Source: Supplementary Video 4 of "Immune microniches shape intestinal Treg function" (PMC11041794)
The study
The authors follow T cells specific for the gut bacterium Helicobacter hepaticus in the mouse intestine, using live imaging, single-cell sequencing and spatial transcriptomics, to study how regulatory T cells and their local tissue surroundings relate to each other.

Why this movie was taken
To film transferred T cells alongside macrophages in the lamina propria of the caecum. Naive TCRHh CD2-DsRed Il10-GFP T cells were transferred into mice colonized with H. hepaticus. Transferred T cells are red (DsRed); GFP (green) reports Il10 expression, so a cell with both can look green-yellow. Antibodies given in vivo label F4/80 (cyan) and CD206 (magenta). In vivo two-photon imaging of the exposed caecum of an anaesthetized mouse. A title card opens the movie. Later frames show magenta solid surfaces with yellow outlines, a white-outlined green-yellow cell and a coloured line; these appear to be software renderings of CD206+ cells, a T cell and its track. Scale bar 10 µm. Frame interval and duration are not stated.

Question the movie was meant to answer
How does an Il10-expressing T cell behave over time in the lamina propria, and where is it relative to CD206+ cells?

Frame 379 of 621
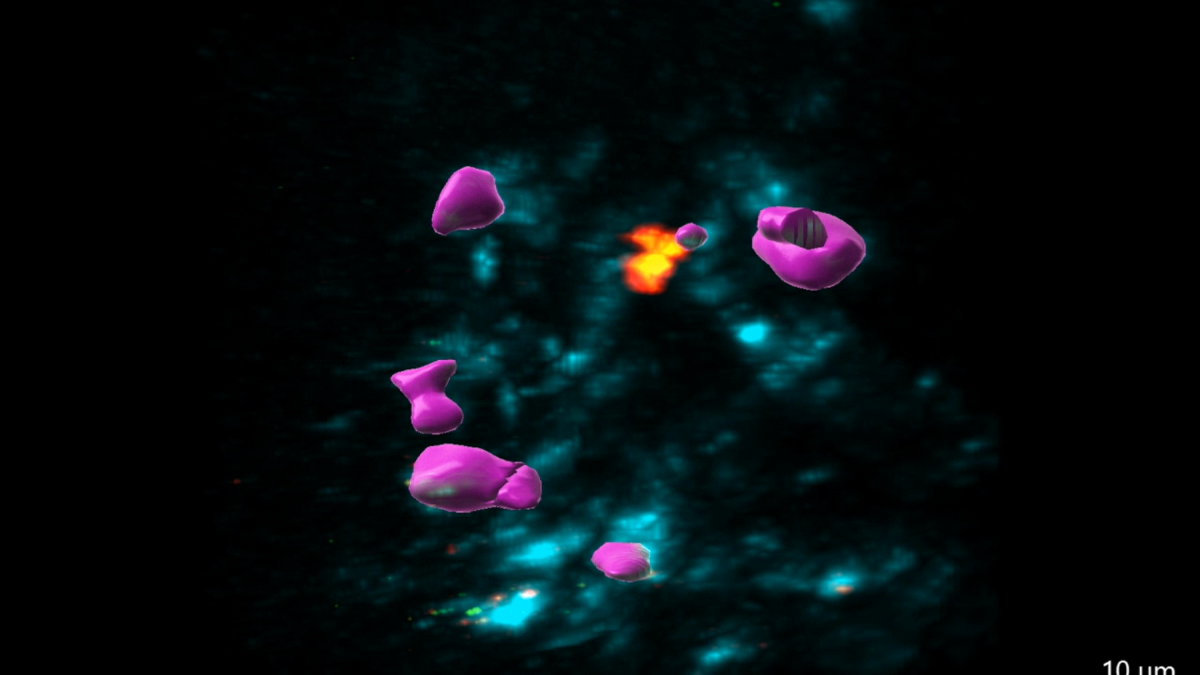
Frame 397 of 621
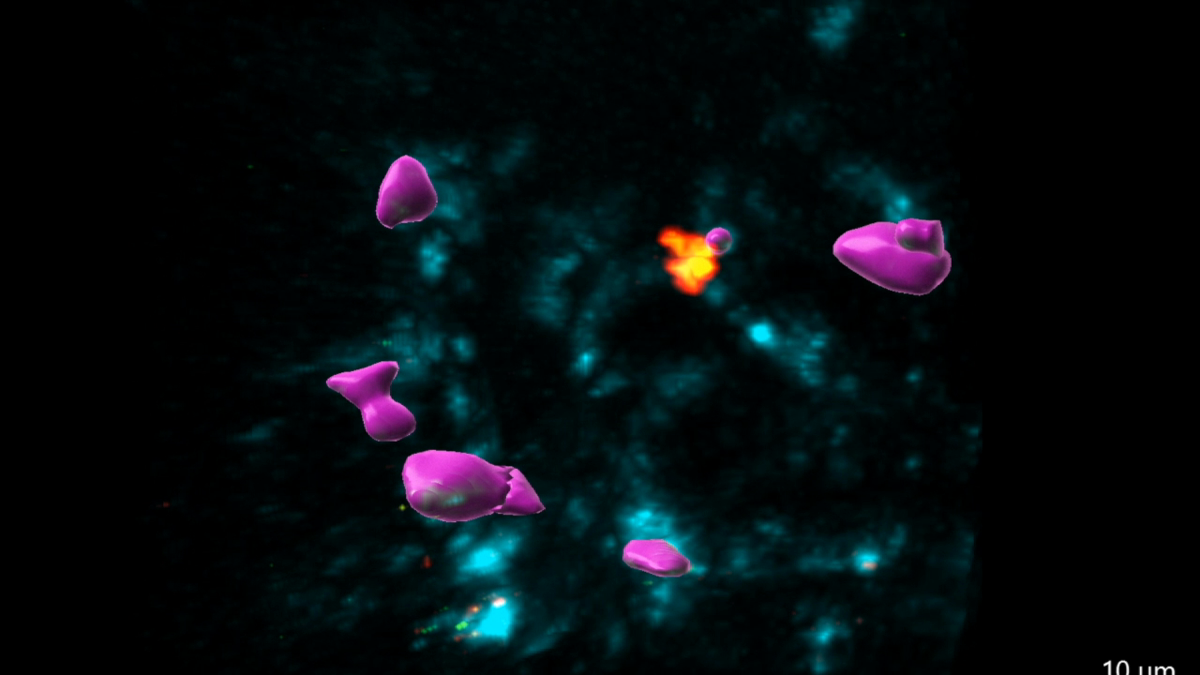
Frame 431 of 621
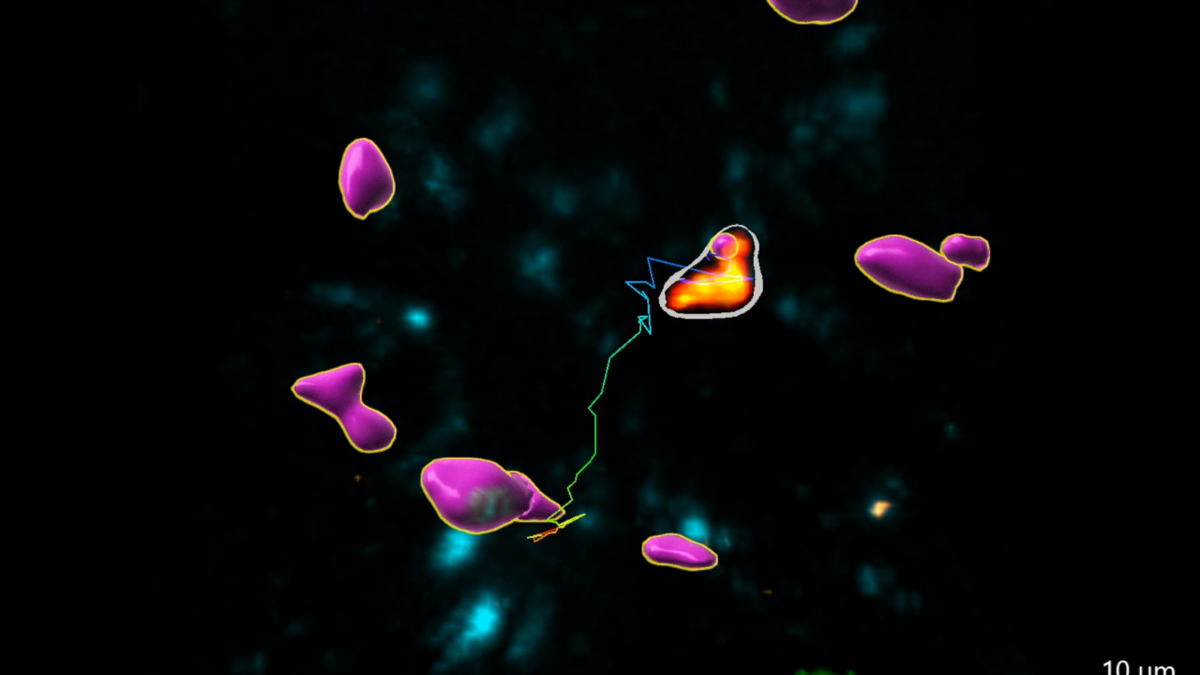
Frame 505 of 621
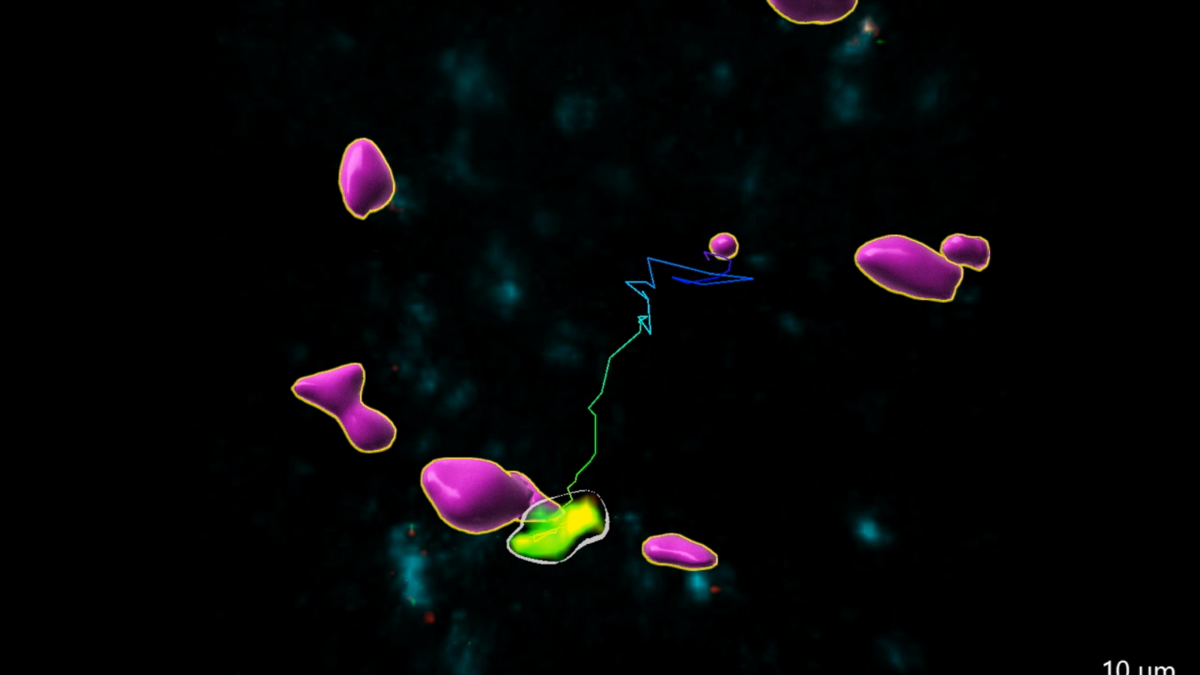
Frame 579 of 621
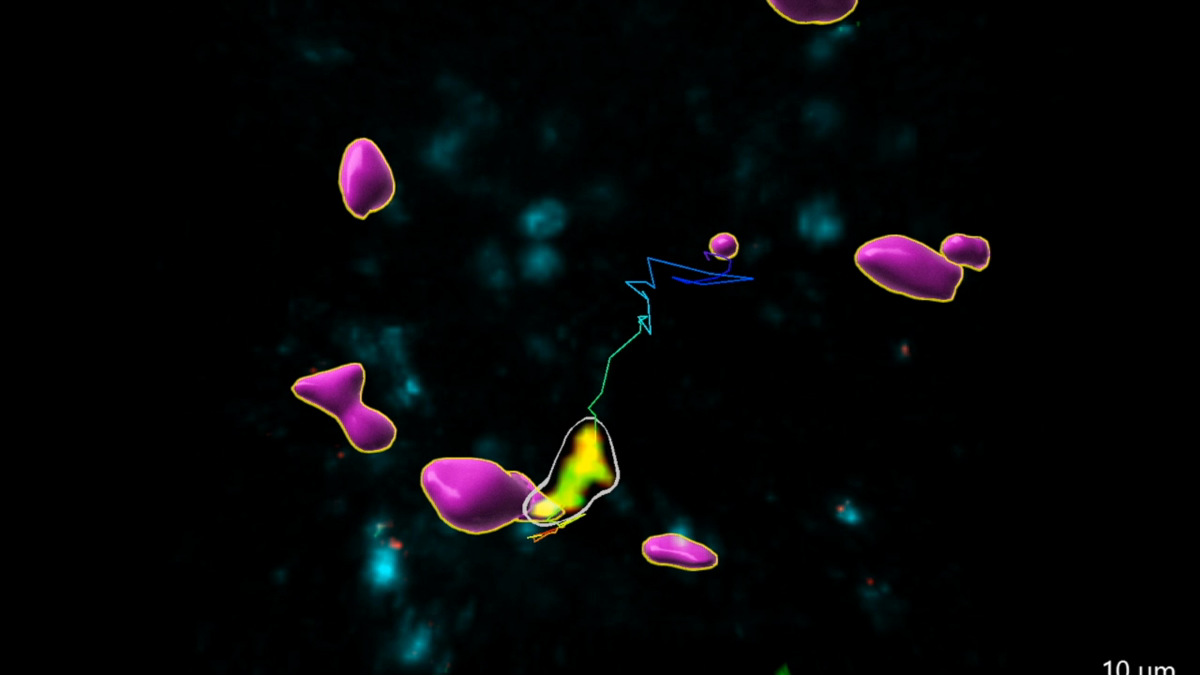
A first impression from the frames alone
The T cell's front appears pinned at the CD206+ object while its rear pivots and retracts, as if tethered at one point. Seen: the elongated cell first touches the narrow end with a tapered tip. Over the next time points the forward margin hardly moves, while the rear swings from in line with the run to lying beside the object, then shortens (579, 486, 587, 503, 621). A cell that is only crowded or randomly slowing would more likely shift or round up as a whole. Known: T cells that receive a stop signal anchor at the contact and lose their trailing uropod. Inference: a local adhesive or antigen-dependent anchor on or near this CD206+ cell. A matrix obstacle, a chemokine source or a turn along a tissue boundary could look the same. The CD206+ surface is static and the view fixed, so membrane contact is not proven.

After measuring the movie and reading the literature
Gut T cell stops beside a macrophage outline
In one filmed event, a crawling gut T cell reached a drawn macrophage outline, bent, slowed and shortened with its front stopping before its tail, which ordinary stopping explains and which does not show that its front was tethered.

Several tests this claim needs cannot be run: no depth view at contact, no CD206 signal over time, no comparable stop away from macrophages, no blockade. There is one cell and one arrival; the second showing is a replay.

A crawling T cell is long, with a leading front and trailing rear. When it stops, the front stops first, the rear catches up and the cell shortens. Does this cell do more, with its front pinned to a CD206+ macrophage and its rear swinging around the pin?

The arrival is real. Using the Fig. 5f time stamps, frames are about 30 s apart; the cell reaches the cleft object about 14 min in and stays about 10 min, to the end. Four-minute displacement drops from 23 to 1-3 µm, the axis turns about 50-60 degrees and length falls from 17-19 to 10-13 µm.

Part of the reader's impression holds. At 479-489 the front moves about half as much as the rear (2.1 against 4.0 µm rms), at three segmentation thresholds. Such front-quiet windows, 6 of 45, occur only on arrival. An earlier pause did not show them, which counts against my reading.

The tether does not follow. The front travels 9.3 µm after reaching the narrow end. The tip lies about 1 µm from the outline at 477-483 but about 3-7 µm away from 487 on, while another part of the cell stays within 1.1 µm. From 487 to 503 both ends are equally still. A rear that merely copies the front 2-2.5 min later would move 3.5-3.8 µm rms; it moved 4.0, though the match leaves 2.3-3.0 µm unexplained. A slight sideways swing of the rear remains possible.

Contact is unproven. The CD206 surfaces are fixed, the view never rotates at arrival, and F4/80 loses nearly all similarity to the start and fades on the object before arrival, along with the whole field. Falling DsRed and area may explain some late shortening. Videos 2 and 3 lack a macrophage label.

The paper already shows this cell reaching this object (Fig. 5f), without front/rear analysis. Stop-mode shortening and turning are described for T cells (PMC9090490), as are TCR stop signals with uropod loss (PMC2928276). I commit to ordinary turn-and-stop geometry with an untested trigger, about 65%; contact-dependent arrest of any kind about 25%; a front point anchor about 5%.

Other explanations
Percentages overlap; 1 and 2 concern the trigger, not the shape change.
1) Contact-dependent arrest at the CD206+ macrophage. For: cell edge within 0-1.1 µm of the outline for about 10 min. Against or missing: n = 1, static surface, projection only, no blockade or calcium. About 25%. Point anchor at the front specifically: about 5%, because the tip moves from about 1 to 3-7 µm away, although the front is the quieter end at 479-489.
2) Obstacle or tissue boundary. For: the path bends round the narrow end. Against: no boundary or collagen is shown. About 20%.
3) Focal change or loss of signal mimicking the stop and shortening. For: DsRed and area fall, F4/80 decorrelates. Against: the stop is already clear at 487-499 while red is still 155-204 and green 194-207. About 15% as main cause; likely contributes late.
4) Macrophage no longer where drawn. For: F4/80 excess on the object falls from 12-19 to 1-2 by frame 445. Against: global cyan falls too and the surface is opaque. Cannot tell.

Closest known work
Nearest: PMC11041794 (opened), same cell and arrival, presented as movement between CD206+ macrophages. Left as new: only the front/rear description of one event.
PMC9090490 (opened, passages): T cells in 3D matrix, run/stop modes, longer and thinner in run, turning motifs, uropod retraction. Same shape change; in vitro, no macrophages.
PMC2928276 (opened, passages): TCR stop signal with uropod loss. It is the mechanism the reader invoked; not measured in this movie.
PMC9462475 (opened, passages): Tregs in islet allografts, motile and preferentially contacting CD11c+ APCs. Another tissue; no pivot analysis in the passages read.
PMC5063845: abstract only.

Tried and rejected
F4/80 drift correction by phase correlation: unreliable, shifts up to about 40 px. Frame 497 dropped in a check after a failed first segmentation. Video 2 automatic tracking failed. First gap script failed, rerun in a check. Step correlation of front and rear after 487 mixed (x 0.59, y -0.3), so no shared-drift claim. Depth at contact not testable: the only rotation is at time 0. Replay counted as repeat: rejected. My earlier wording that no lateral swing exists was too strong and is withdrawn.

